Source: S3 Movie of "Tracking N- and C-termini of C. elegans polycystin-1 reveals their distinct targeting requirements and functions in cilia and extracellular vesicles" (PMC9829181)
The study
LOV-1, the worm counterpart of human polycystin-1, is made in male-specific ciliated sensory neurons. The authors use CRISPR to add fluorescent tags to its N-terminal or C-terminal end at the native gene, and study where each end goes in living males.

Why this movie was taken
It is a time-lapse of the N-terminal end, taken to look at transport in sensory dendrites. The only signal, shown in white, is mScarlet-I on the N-terminus of LOV-1 (label: mSC::LOV-1). Day 1 adult males were anaesthetised with levamisole and filmed by Airyscan confocal microscopy. Single panel. The first and last frames differ in magnification, so the file may join several clips or zoom in; the clock reads 0 s at first and 1 min 26.8 s at last, and may restart in between. Scale bar 10 µm. The caption does not give the body region, or say whether the other end is also tagged.

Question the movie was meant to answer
Does the tagged N-terminus move within the neurons, and if so where, in which direction and how often?

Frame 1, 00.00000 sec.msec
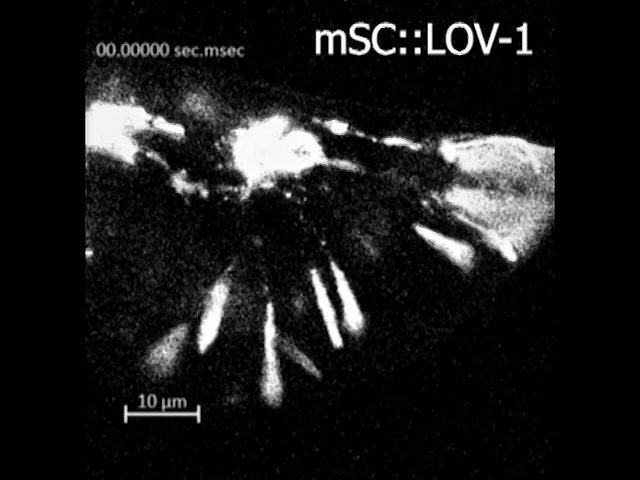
This is most likely the male tail, where sensory rays fan out from the body, although the caption does not name the region. From other work, each ray except ray 6 houses an RnB neuron that makes LOV-1. The RnB soma lies in the lumbar ganglion and sends a dendrite into the ray, ending in a cilium. LOV-1 works there with the channel PKD-2 in mate sensing, and is predicted to be cleaved at its GPS site, so the N-terminal half may travel apart from the channel-like C-terminal half. In other studies, kinesins and dynein move ciliary cargo in vesicles along dendritic microtubules.

The neurons appear to hold a large pool of tagged N-terminus in their somata, probably the saturated mass with a dimmer patch that could be a nucleus. Faint puncta line up between this mass and one ray, as expected of vesicles in a dendrite, but a single frame cannot show whether they move. The rays contain strong rod- or club-shaped signal, up to about 14 µm long and 2 µm or more wide. That is too large for a cilium alone, so it may include distal dendrite, N-terminus released into the ray, or autofluorescence. The broad posterior glow is similarly ambiguous. The test is whether puncta travel toward the cilium, back to the soma, or stay put.

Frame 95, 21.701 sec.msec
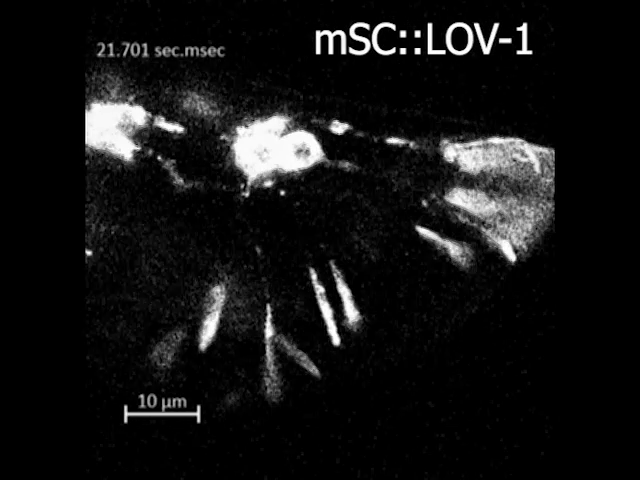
The neurons return N-terminal LOV-1 carriers from the middle ray along its dendrite toward the soma. One bright punctum leaves the base of the ray in the first few seconds and covers more than 6 µm by 16 s at about 0.5 µm/s. A second follows the same path from about 11 to 21 s at roughly 0.6 µm/s. Each can be followed almost continuously, so this is directed transport, not different vesicles appearing by chance, and the tail barely drifts. The motor is untested. In C. elegans phasmid dendrites, microtubule minus ends point toward the cilium and dynein drives cilium-directed travel [PMC11970479], so soma-directed carriers here may use a kinesin.

The arc of process between the two soma groups carries traffic both ways. A bright punctum moves about 2.5 µm away from the larger somata (2–11 s, 0.3 µm/s) while fainter spots pass toward them at about 1 µm/s. Whether the arc is dendrite or axon is unknown.

Other puncta mostly stay put, including one beneath the somata and one above a paired ray, as expected of docked carriers. The somata now show two dim discs, probably nuclei. Most signal fades in place, suggesting bleaching.

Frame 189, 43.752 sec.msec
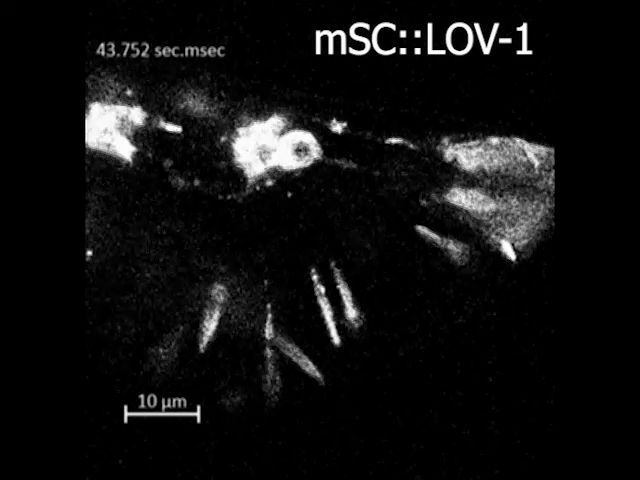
The second middle-ray carrier turns round and heads back out toward the ray. At about 21.5 s the punctum stops short of the somata, reverses, and covers about 6–7 µm toward the ray by 28–29 s at about 1 µm/s, nearly twice its inward speed. A punctum then waits at the ray base until about 34 s and moves toward the soma again, slowly at first (about 0.3 µm/s to 44 s). It is probably the same carrier shuttling, although the bright ray hides its identity during the pause. The switch suggests that opposing motors can act on one carrier, without showing which.

On the arc, two carriers run toward the larger somata together at about 0.8–0.9 µm/s. One pauses near 32 s and then backs up about 3 µm at 0.5 µm/s. The other reaches the short process beneath the somata at about 32 s and lingers there until about 42 s.

Other carriers are held in place. A punctum proximal to the paired rays stays put from 25.6 to 32.6 s, then is lost, and the one beneath the somata jitters within about 1 µm, as if tethered. The rays mostly dim, probably through bleaching. The oblique ray instead brightens slightly, suggesting small tail or focus drift.

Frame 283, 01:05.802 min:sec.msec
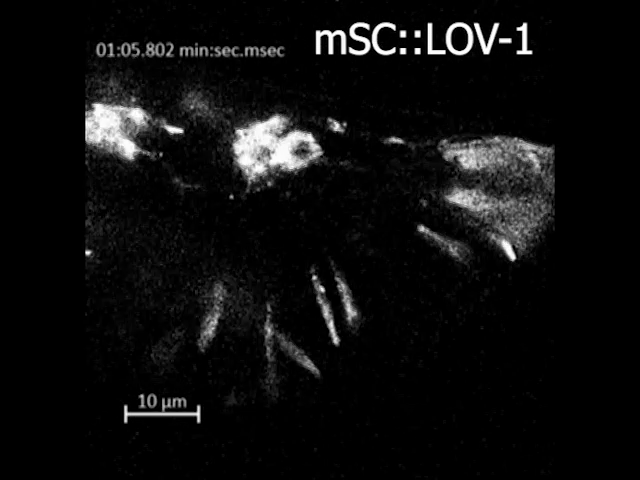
The neurons keep moving N-terminal LOV-1 both ways along the middle ray's dendrite. The carrier that left the ray base speeds up to about 0.5 µm/s and nears the somata by about 54 s. A fainter spot then travels outward from about 58 to 65 s at roughly 1 µm/s. Again the ray-directed trip is faster, as would be expected if different motors drive the two directions.

In the arc between the two soma groups, the beaded line beneath the larger group is a train of three or four carriers leaving these somata at 0.3–0.5 µm/s, fading from view by about 58 s. Another sets out along the same stretch at about 62 s and is the bright punctum on the arc at 65.8 s. Near the anterior somata, a spot that had been nearly still starts creeping toward them at about 60 s. The somata shift by less than about 0.3 µm, so tail drift does not explain these runs.

Softer patches on the arc stay put, and the beads inside one paired ray barely move. The punctum beneath the somata holds its position, supporting tethering, and dims sharply after about 59 s. Continued dimming fits bleaching, which also makes later carriers harder to see.

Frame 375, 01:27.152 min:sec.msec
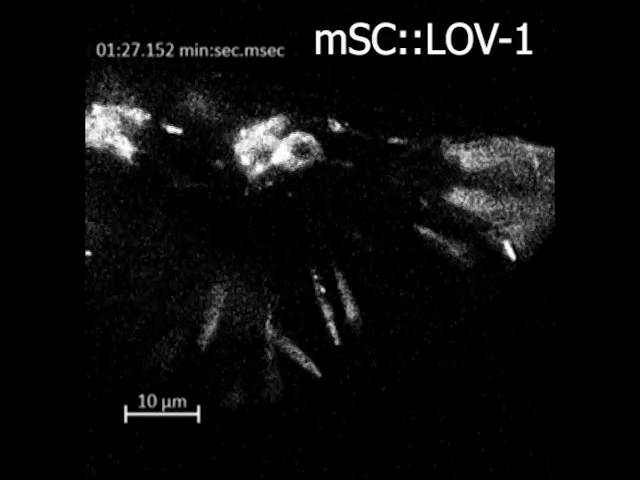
The neurons still shuttle small N-terminal LOV-1 carriers, while most of the protein stays in somata and rays. On the arc below the larger soma group, one carrier creeps outward until about 70 s while a fainter one runs inward past it at about 1.2 µm/s. A spot then moves about 3 µm outward (70–74 s), and a spot from the same place runs back toward the somata (76–79 s), both at about 0.9 µm/s. It is probably one vesicle changing direction, though it nearly fades from view at the turn.

A spot near the anterior somata moves steadily toward them at about 0.2 µm/s until about 72 s, much farther than the tail drifts. From about 82.5 to 86 s another spot leaves the region beneath the larger somata and covers about 3 µm toward the paired rays at about 0.9 µm/s, probably outward transport in a second ray dendrite. No clear carrier follows in the middle ray's dendrite.

A patch beside the larger somata stays put, as do the beads in the paired ray. As the somata dim, a persistent bright region shows beside a nucleus, possibly Golgi. Carriers thus move in both directions here too, but bleaching now leaves few to count.

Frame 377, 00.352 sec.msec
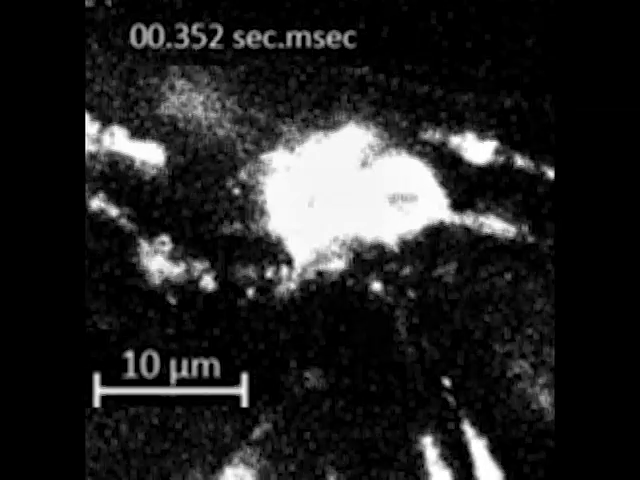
The neurons have not refilled with N-terminal LOV-1. The clock has restarted at 0.35 s, and the same two-lobed somata, paired rays and side processes return at about twice the magnification and the same display brightness as at the start. This is the earlier recording replayed. The bright, nearly saturated somata, with only a slit of one nucleus still dark, therefore say nothing about new synthesis or recovery from bleaching.

The closer view better defines the transport routes. A line of small puncta runs from beneath the somata toward one paired ray, with a spot about 3 µm short of its proximal end, as expected of LOV-1 vesicles in a dendrite entering that ray. The arc of process carries lumpy accumulations and separate spots, and another process leaves the posterior soma, its identity unclear. The punctum beneath the somata is the one I called tethered.

No movement can be read across the restart, and runs seen from here on are second views of the same events, not independent ones.

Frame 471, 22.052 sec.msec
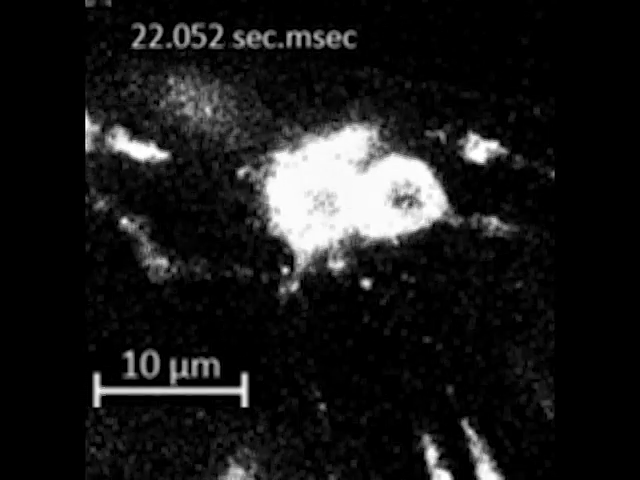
Two N-terminal LOV-1 carriers travel one after the other from the middle ray toward the somata. The closer view separates them: the first, bright and slightly elongated, moves steadily up the dendrite and fades near 16 s; the second enters behind it at about 11–13 s and is still compact when it halts near 21.5 s, so the spot at 22 s is not the first carrier pausing. Their paths overlap, so the dendrite probably offers a shared track. The motor is untested.

On the arc, the outlying puncta are moving rather than simply bleaching. One slides about 2.5 µm away from the larger somata and merges with the lumpy accumulation by about 11 s, while smaller spots leave that accumulation and run toward the somata at about 1 µm/s. The accumulation could be a place where carriers gather and leave, perhaps an endosomal station. The small ring-like body beside it, possibly a large vesicle or endosome, is lost.

Other carriers are held in place. The punctum beneath the somata shifts less than about 1 µm, as if tethered, and a fading spot remains near one paired ray. The somata dim to reveal two nuclei, so bleaching probably dominates over export.

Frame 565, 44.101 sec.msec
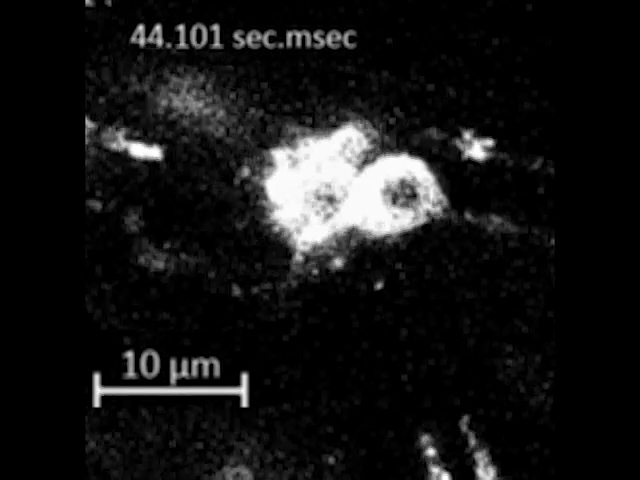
The middle ray's carrier reverses in plain view and heads out toward the ray. The spot holds still for about half a second near 21.5 s, then retraces its path at about 1 µm/s, and its unbroken track makes this one vesicle changing direction, not two passing. From about 37 s a punctum comes back into view from the ray base, moving slowly toward the soma.

The arc also carries two-way traffic. From about 22 to 32 s two carriers run toward the larger somata at about 0.8–0.9 µm/s; one turns back about 3 µm after 33 s, while the other reaches the short process beneath the somata and lingers. From about 42 s, spots leave this process outward, spreading into a short train by 44 s. Carriers thus arrive, wait and leave at this site. Whether the arc is dendrite or axon is unknown, so outward need not mean ciliary.

The punctum beneath the somata stays within about 1 µm, dimming and brightening again, as expected of a tethered carrier drifting through focus. Somata, arc and rays keep fading in place, consistent with bleaching; the nuclei stand out more clearly and the paired rays look beaded.

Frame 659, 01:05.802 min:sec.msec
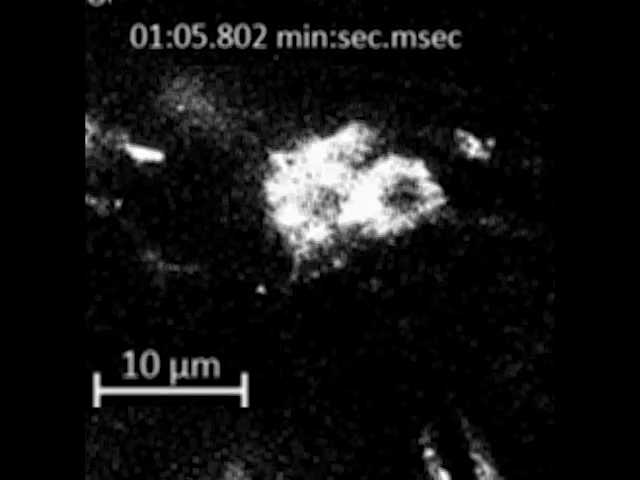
The larger soma group sends N-terminal LOV-1 carriers outward along the arc. The train that set out at about 42 s spreads into three or four spots moving away at 0.3–0.5 µm/s and fading by about 58 s. Another carrier forms at the tip of the short process, separates at about 62–63 s and has moved about 0.5–1 µm farther out by 65.8 s (roughly 0.2–0.3 µm/s). The somata barely shift, so tail drift is a poor explanation.

In the middle ray's dendrite, one carrier completes its run toward the soma by about 54 s at 0.5 µm/s, and a faint spot heads the other way from about 58 s at roughly 1 µm/s. The same dendrite thus keeps working in both directions, with the ray-directed trip faster. Near the anterior somata, a spot that had sat still on the arc begins to creep toward them at about 60 s, so long pauses can end in movement.

The punctum beneath the somata stays put, dims after 59 s and is barely detectable at 65.8 s, probably through bleaching and focus. Elsewhere signal fades in place, leaving bright perinuclear regions that could be ER or Golgi.

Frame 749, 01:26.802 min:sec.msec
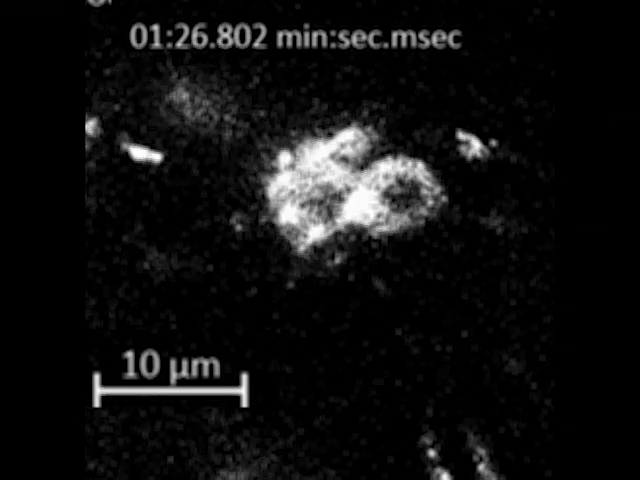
The neurons keep moving N-terminal LOV-1 carriers in both directions, while most of the protein stays in somata and rays. Near the anterior somata, one spot moves steadily toward the cell bodies at about 0.2 µm/s until about 72 s. The neighbouring bright rod shifts only about 0.3 µm, which favours transport over drift.

The arc's carriers do not simply stop. One creeps outward until about 70 s as another runs inward past it at about 1.2 µm/s; a spot then goes about 3 µm out (70–74 s), and one comes back from there (76–79 s), both at about 0.9 µm/s. Spots seen near one site around 69 and 80–83 s are therefore probably a return visit after a round trip, not a pause.

Beneath the larger somata, the tethered punctum persists weakly to about 84 s, so it dimmed without leaving. From 82.5 to 86 s another spot passes it and covers about 3 µm toward the paired rays at about 0.9 µm/s, so outward transport probably also occurs in a second ray's dendrite.

Somata fade in place, probably by bleaching, leaving a bright wedge between two nuclei, perhaps ER or Golgi.

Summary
In what is most likely the male tail, neurons hold N-terminal LOV-1 mainly in somata, with more signal in the rays and thin processes. From other work, RnB neurons send dendrites into the rays, and motors carry ciliary cargo in vesicles along dendritic microtubules.

Small carriers move throughout the first pass (0–87 s). In the middle ray's dendrite, two run from the ray toward the soma (0–16 and 11–21 s). The second reverses at about 21.5 s and returns to the ray base by about 29 s. A punctum waits there, then heads back toward the soma (34–54 s), and a faint one goes out again (58–65 s). On the arc between the two soma groups, carriers arrive beneath the larger somata, linger, leave in a train (42–58 s) and reverse. The clock then restarts in a closer view, a replay of the same recording that adds no independent events. Signal otherwise fades in place, probably by bleaching, with no evidence of net export.

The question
Yes, the tagged N-terminus moves within the neurons, in both directions. The best case is the middle ray's dendrite: three soma-directed runs (about 0.5–0.6 µm/s, one starting at 0.3) and two ray-directed runs (about 0.9–1.1 µm/s, the second faint) in 87 s. That is about one run every 17 s over some 9 µm, but one shuttling carrier may account for several. A further ray-directed run toward the paired rays (82.5–86 s, 0.9 µm/s) suggests transport in a second dendrite. The arc carries traffic both ways at about 0.2–1.2 µm/s, but may be dendrite or axon.

With one animal and few runs, no net direction is established, and bleaching hides later carriers. Transport into cilia is not shown, because the bright rays mask anything moving inside them. Motors are untested. In C. elegans phasmid dendrites, minus ends point toward the cilium and dynein drives cilium-directed travel [PMC11970479]; if ray dendrites are alike, dynein would take carriers out and a kinesin would bring them back.

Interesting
1. *Shuttling carriers.* One middle-ray punctum visibly turns round, and arc carriers reverse near 33 s and probably near 75 s. Outward trips in the ray dendrite are about twice as fast as inward ones, which may reflect two motors on one vesicle. Sure of the 21.5 s reversal; the speed difference rests on few runs. Test in motor mutants, with a co-tagged C-terminus to see whether both ends ride together.

2. *Stationary carriers.* The punctum beneath the somata stays within about 1 µm for over a minute, dimming but still detectable to about 84 s, while others pass. It could be a docked vesicle or endosome. General arrest by levamisole is unlikely, since neighbours move. Test with endosome markers and other immobilisation.

3. *Beaded rays and uneven fading.* Fixed beads appear in the paired rays as they dim (44–87 s). They could be LOV-1 clusters in distal dendrite or cilium, or N-terminus released into the ray. The wedge between two nuclei and the rod beside the anterior somata stay bright while the arc falls to about an eighth of its starting signal. The wedge could be ER, Golgi or overlapping cytoplasm, and its saturation exaggerates the difference; the rod could be autofluorescence. Test with ciliary, glial and organelle markers, untagged males and unsaturated z-stacks.

